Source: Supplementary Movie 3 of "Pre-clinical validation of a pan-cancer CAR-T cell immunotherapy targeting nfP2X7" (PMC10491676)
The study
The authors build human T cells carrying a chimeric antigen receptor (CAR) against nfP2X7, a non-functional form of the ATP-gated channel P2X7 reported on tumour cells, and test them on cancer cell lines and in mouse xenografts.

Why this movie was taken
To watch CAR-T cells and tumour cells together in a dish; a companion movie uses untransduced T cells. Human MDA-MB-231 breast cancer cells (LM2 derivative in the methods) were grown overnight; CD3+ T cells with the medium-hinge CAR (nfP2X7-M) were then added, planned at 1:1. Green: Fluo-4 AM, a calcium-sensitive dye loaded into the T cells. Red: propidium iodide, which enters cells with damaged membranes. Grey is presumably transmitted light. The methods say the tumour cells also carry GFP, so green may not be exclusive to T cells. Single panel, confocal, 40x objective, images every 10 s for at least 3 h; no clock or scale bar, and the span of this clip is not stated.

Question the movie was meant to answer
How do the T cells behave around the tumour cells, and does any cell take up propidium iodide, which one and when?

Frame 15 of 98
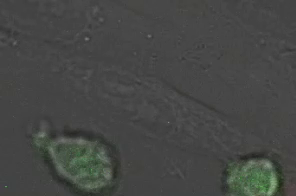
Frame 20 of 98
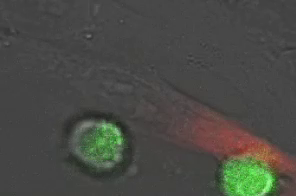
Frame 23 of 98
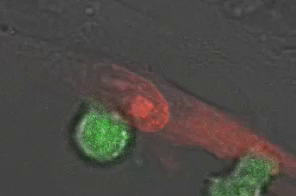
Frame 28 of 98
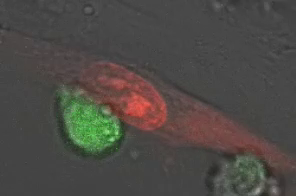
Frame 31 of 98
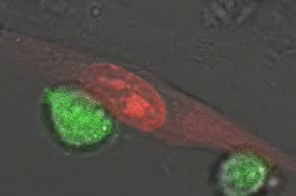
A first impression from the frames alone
Permeabilization starts beside one T cell, just after that T cell's Fluo-4 rises. Seen: the second T cell brightens at frame 16. Propidium iodide appears in the target between frames 17 and 18, peaks beside that contact, then stains the near end of the nucleus before the far end. Established: CAR signalling raises calcium, which supports granule release, and perforin pores often give only brief propidium iodide entry that the target repairs. Inference: the second T cell delivered the hit, and the entry was too large or too sustained to repair, so the target died by fast lysis. No broad flattened synapse is visible at that moment.

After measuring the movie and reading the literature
One killer cell's hit, then delayed tumour-cell death
In the one tumour cell filmed, a dye marking membrane damage entered beside one engineered T cell as that T cell's calcium signal surged; most uptake was over within about a minute, the cell began to shrink back minutes later and blebbed about ten minutes later, so fast bursting is not what the movie shows.

What cannot be tested comes first: there is one event in one tumour cell, no perforin or granzyme reporter, no resealing probe and no matched negative contact beyond one untransduced movie. Cause and mechanism are inference.

The first reader saw propidium iodide (PI) enter beside one T cell just after its calcium dye rose, and inferred an unrepairable hit and fast lysis. The event is real; the timing needs tightening and the ending does not fit.

Only 62 of 98 images are distinct. Fig. 5c shows this field at 0 and 13 min, from which I infer about 8.6 s per coded frame. T2's signal runs 33, 56, 108, 112 at frames 15, 16, 18, 20. The 56 lies within its earlier range; the outstanding surge shares an image with the first PI. That is coincidence within roughly 20 s, not a proven lead. Only 1 of T2's 4 larger rises came with PI, and T1 brightens without any, so a Fluo-4 rise is not sufficient.

In that image PI reaches 20% of its maximum, strongest beside T2, and then fills the near before the far end of the nucleus. T2 is flattened with a green cap over the target, so a broad contact is visible. The entry point moves towards the right edge with 2 of 4 reference frames, and faint red sits in that corner beforehand, so an off-screen source is unlikely, not excluded.

Uptake reaches 94% of maximum by about 50 s. Cytosol beside T2 then drops 2.4-fold by frame 34, before T2 moves inward, while the far nucleus fills. Pore closure is the simplest reading. Against it, total red later falls 30% and rises 16% before blebbing, from leak, bleaching, focus, compaction or new uptake; I put transient entry at 60%. The cell does not simply hold its shape: its red area shrinks from about frame 29 and its process retracts, with blebbing about ten minutes after entry. This looks more like delayed, apoptosis-like death than immediate lysis.

In the untransduced movie there is no burst, but its one tumour cell does redden faintly and slowly near the T cell. Specificity is suggested, not shown.

The paper shows two stills and calls PI-positive cells dead; I found no kinetics in the parts checked. The nearest paper opened reports brief perforin-dependent entry at the contact; the full calcium-PI-repair sequence is, from memory, Lopez et al. 2013, whose design is confirmed in a check. This is one CAR-T example of a known process.

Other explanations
1. Sustained, unrepaired permeabilization with fast lysis (first reader). For: PI stays in the nucleus; total red rises 16% in frames 70-86. Against: most influx over in about a minute; blebbing only at about 10 min. 25%.
2. Pores stay open and the plateau is dye-binding equilibrium with nuclear DNA drawing PI. For: a plateau alone cannot tell, and later signal loss shows the cell is not a sealed box. Against: 2.4-fold fall beside T2 before it moves inward. 30% (overlaps 1).
3. PI entered outside the field to the right, or another T cell acted there. For: 2 of 4 normalisations peak at x=271-287; corner red predates the event and brightens with it. Against: raw peak at T2, coincidence with T2's surge. 12%.
4. T1 delivered the hit. For: T1 brightens after contact. Against: at frame 18 T1 is at the far end, where red is about 0. 2%.
5. The Fluo-4 rise is a focus artefact or bleed-through. For: T2 varies widely (0-112) and 3 of 4 rises carry no PI. Against: red and green are spatially distinct at onset. 7%.
6. Spontaneous or light/dye damage coinciding with contact. For: 1 event only; the untransduced tumour cell also reddens slowly. Against: abrupt onset beside an active contact. 6%.

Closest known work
Nearest paper opened: PMC8410835, perforin-dependent Ca2+ entry starting at the CTL-tumour contact, median 30 s, followed by survival in 90%. Same: brief, contact-localized hit on an adherent tumour cell. Differs: Ca2+ reporter rather than PI, perforin tested genetically, many cells; here 1 CAR-T target that dies.

Lopez et al. 2013, Blood ('Perforin forms transient pores...'): not found as an open PMC entry, not opened. From memory of its abstract, a lead only: killer calcium flux, permeabilization within about 30 s, repair within about 20-80 s, rounding within about 2 min. PMC9043813 (opened) confirms that it combined effector Ca2+ signals with 100 uM PI time-lapse on OT-I CTL and MC57 targets.
PMC9043813 (opened): apoptosis, secondary and primary necrosis of CTL targets separated by FRET; no PI front. It shows primary necrosis does occur.
PMC6470706 (opened): review; granule release assumed the main CAR-T route.
PMC5978443 (opened): CAR synapses disorganized, fast signalling.
PMC11850619 (opened): CAR-T perforin pores and pH.
PMC6881447 (opened): killers are spared in the synapse.

Left as new: only a spatial PI record along one elongated CAR-T target.

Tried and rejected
Frames 16, 17, 18 as separate time points: rejected, duplicates. T2 at frame 16 as a distinctive trigger: rejected, within its earlier range. Red as saturation or green bleed: rejected, red unsaturated at onset and highest outside T2. Thickness-normalised entry point: inconclusive, depends on the reference frame. 'The cell keeps its shape for ten minutes' and 'no second PI rise': both withdrawn on re-reading checks (area shrinks from about frame 29; red rises 16% in frames 70-86). Far-cytosol region discarded after frame 40, covered by T1. T2 mask area and mean: unreliable because the frame cuts T2; fixed region used. Movies 1 and 2 not opened: intravital, no PI.

